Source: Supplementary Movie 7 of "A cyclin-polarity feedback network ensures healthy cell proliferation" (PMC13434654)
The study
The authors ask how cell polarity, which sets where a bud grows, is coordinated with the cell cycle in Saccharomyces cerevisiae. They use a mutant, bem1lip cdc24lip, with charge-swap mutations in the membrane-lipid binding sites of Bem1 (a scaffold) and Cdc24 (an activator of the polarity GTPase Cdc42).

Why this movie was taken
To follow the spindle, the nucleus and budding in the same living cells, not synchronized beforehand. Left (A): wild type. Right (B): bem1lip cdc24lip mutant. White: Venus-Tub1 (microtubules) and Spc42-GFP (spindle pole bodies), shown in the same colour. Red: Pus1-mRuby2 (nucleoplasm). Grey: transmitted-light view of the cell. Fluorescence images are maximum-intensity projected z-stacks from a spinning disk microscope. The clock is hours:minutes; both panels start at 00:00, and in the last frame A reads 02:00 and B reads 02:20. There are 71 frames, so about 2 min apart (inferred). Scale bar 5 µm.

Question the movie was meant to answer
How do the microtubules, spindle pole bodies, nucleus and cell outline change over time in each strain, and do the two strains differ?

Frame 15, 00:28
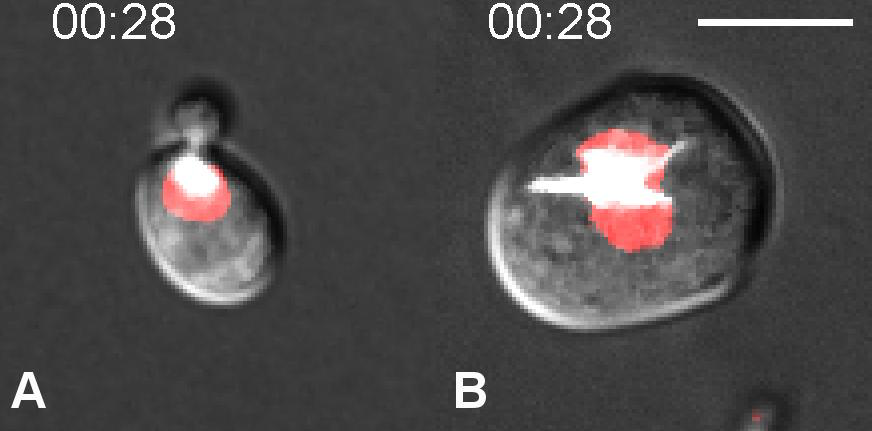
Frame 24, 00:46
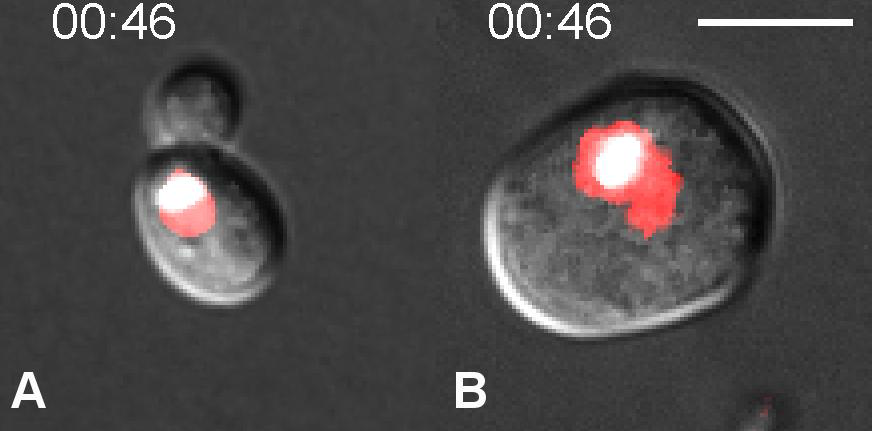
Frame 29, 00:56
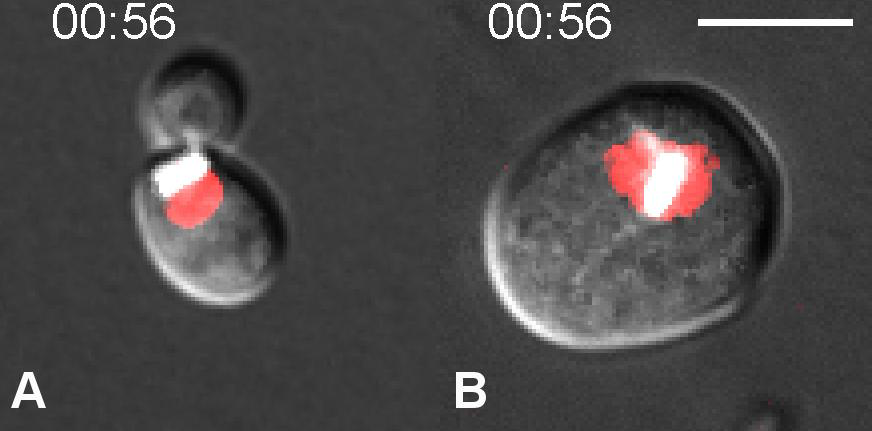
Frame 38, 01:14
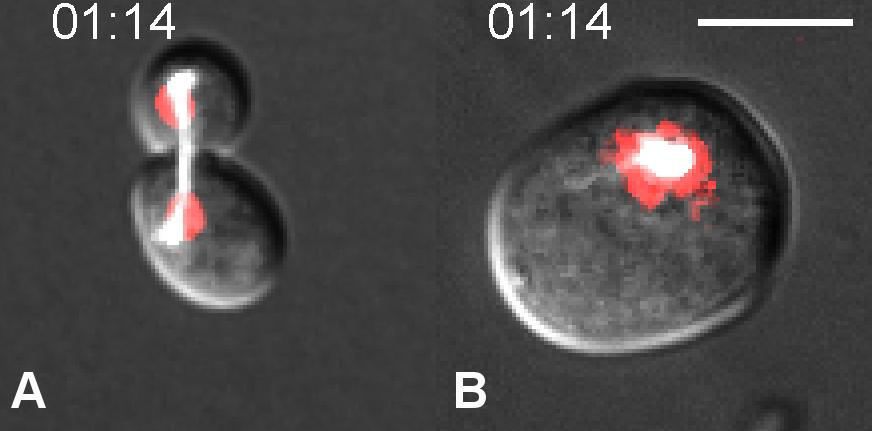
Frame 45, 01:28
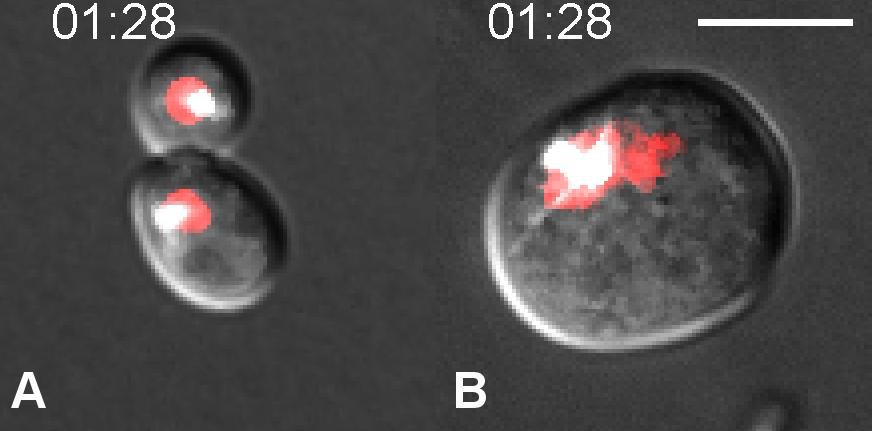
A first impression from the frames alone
Nuclear rounding coincides with a switch from a shifting star-shaped array to a slim bar with thin arms at both ends. Seen: up to 00:48 the nucleus is mostly elongated or bilobed and the microtubule mass is broad, branching and changeable, with short thick arms. From 00:50-00:56 the nucleus is one rounder mass, and the microtubules form a slim bar across it with long thin filaments, seen at opposite ends by 01:00. Inference: this may be a real cell-cycle step, such as pole separation and bipolar spindle assembly around 00:50, rather than a spindle held since the start. The later interval to anaphase (about 50 min) would then resemble the wild-type interval from bud emergence to anaphase (also about 50 min), and the apparent long pre-anaphase delay would shrink. The alternative is that an elongated nucleus and spindle simply turned toward the viewing axis.

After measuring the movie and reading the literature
Nucleus looks rounder; spindle probably already there
In one giant unbudded mutant yeast cell the two-lobed nucleus suddenly looks smaller and rounder about 50 minutes into the movie, but a spindle-sized microtubule bar was probably there already, so the change more likely shows the nucleus turning or folding than the spindle forming.

Two tests the question needs cannot be run. Poles and microtubules share one clipped colour, so poles cannot be counted before 00:48; and only a projection is available, so turning cannot be told from reshaping. Everything below rests on one mutant cell.

The first reader asked whether this cell builds its bipolar spindle about 50 minutes in, signalled by nuclear rounding. If so, its long wait before anaphase would largely vanish.

The nuclear change is seen. Projected area drops 23% between 00:48 and 00:50, the largest step before anaphase; one split there explains 82% of the variance. Bleaching is gradual and frames are not repeated. Rounding is transient: the nucleus is elongated again by 01:20-01:36, though area stays lower.

The microtubule change is not a clean switch. Bar length is 2.17 um before and 2.25 um after. The bar does slim, 1.24 to 1.03 um, which favours the first reader, but without a step and in a fading, saturated image. Arms leave opposite sides in at least 4 of 25 early frames. Single-pole masses in this cell after anaphase reach 1.16 um, but unbudded wild-type masses reach 1.8 um; 17 of 25 early mutant frames exceed that and 8 do not. In the 3 frames after the step the bar looks end-on. Beforehand it lies mostly across the nuclear long axis, late along it. Turning of nucleus and spindle fits this, as inference.

Two other cells argue, weakly, against linking rounding to pole separation. In Movie 5 a nucleus shows no sustained change at the marked separation, though the trace is noisy. In Movie 6 poles are apart for about two hours before the nucleus becomes lobed; shape at separation itself is not visible there. So a lobed nucleus need not mean unseparated poles.

The source paper uses this cell to show spindle formation before budding (Supp Fig 3e); the passages read do not discuss nuclear shape. It reports a 177-minute mean from pole separation to anaphase in unbudded cells of a related synchronized system. About 50 minutes here would be unusually short.

Lobed nuclei in mitotic arrest are known (review). What is left as new is one abrupt apparent rounding of unknown cause.

Verdict: the projected nuclear step is real in 1 cell; turning or refolding with a spindle already present is the likeliest reading (about 70%). Re-dating spindle assembly to 00:50 is not supported, though not excluded (15%).

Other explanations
1) Pole separation/bipolar assembly at about 00:50 (first reader): 15%. For: slimmer bar, 7 of 7 clear bars in frames 29-35, long two-ended arms, nuclear step R2 0.82, and wild-type unbudded masses up to 1.8 um. Against: early bar length and opposite arms; Movie 5 (1 cell) shows no sustained nuclear change at the marked separation (mean about 2340 px before, 2270 after, axis ratio about 1.2), though frame-to-frame noise of 1689-2753 px could hide a brief one; timing would be unusually short for an unbudded cell.
2) True lobe retraction or folding with the spindle already present: 25%, inside the best explanation. For: nucleus stays small with the bar in plane; minor axis falls 93 to 83 px (75 px in frames 36-50). Against: rotation about the spindle axis gives the same; bleaching adds to later shrinkage; long shape returns at 41-49.
3) Existing spindle maturing (slimmer bar, longer arms), with the nuclear change coincidental: 10%. For: width 1.24 to 1.03 um. Against: bleaching and clipping also narrow a saturated bar.
4) Display, focus or z-range loss, or other: 5%. Stacks were 10-15 planes at 0.3-0.5 um, about 3-7 um, in a cell about 9 um across, so part of a tilted nucleus may lie outside the stack. Against bleaching or splicing: single 2-min step, normal frame difference.

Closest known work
Nearest, opened: PMC9375157 (keyword passages) - nuclei in mid-M arrest become extended, cashew-like, bilobed or folded round vacuoles, unlike cycling cells. Same: lobed nucleus in mitotic delay. Differs: drug or APC/SAC arrests, no polarity mutant. Left as new: only an abrupt apparent rounding in 1 unbudded polarity-mutant cell, cause unknown.
PMC13434654 (source, opened): same movie; early spindle and long pre-anaphase delay; rounding not mentioned in passages read.
PMC10298490 (review, opened, keyword passages): nuclear flares in mitotic delay; cites Witkin 2012 and Walters 2014, which I did not open.
PMC3983083 (search result only, not opened): astral microtubule pivoting, a lead for swinging arms.

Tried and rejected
Clean microtubule change-point: not found. Bleaching or duplicate frame as cause of the nuclear step: rejected. Movie 5 aligned on the marked pole separation: no sustained change, n = 1, noisy. Movie 6: nuclear outline is seen only once Clb2 appears (after about 01:10), so shape AT pole separation is not testable there; only one pole is visible in some lobed frames (36, 40), and signal drops at frames 42-43, perhaps focus. Movie 4: unbudded nuclei enlarge under prolonged Clb2, no poles. Movie 3: dim nuclei, no poles. Checks were failed scripts and give no results used here.

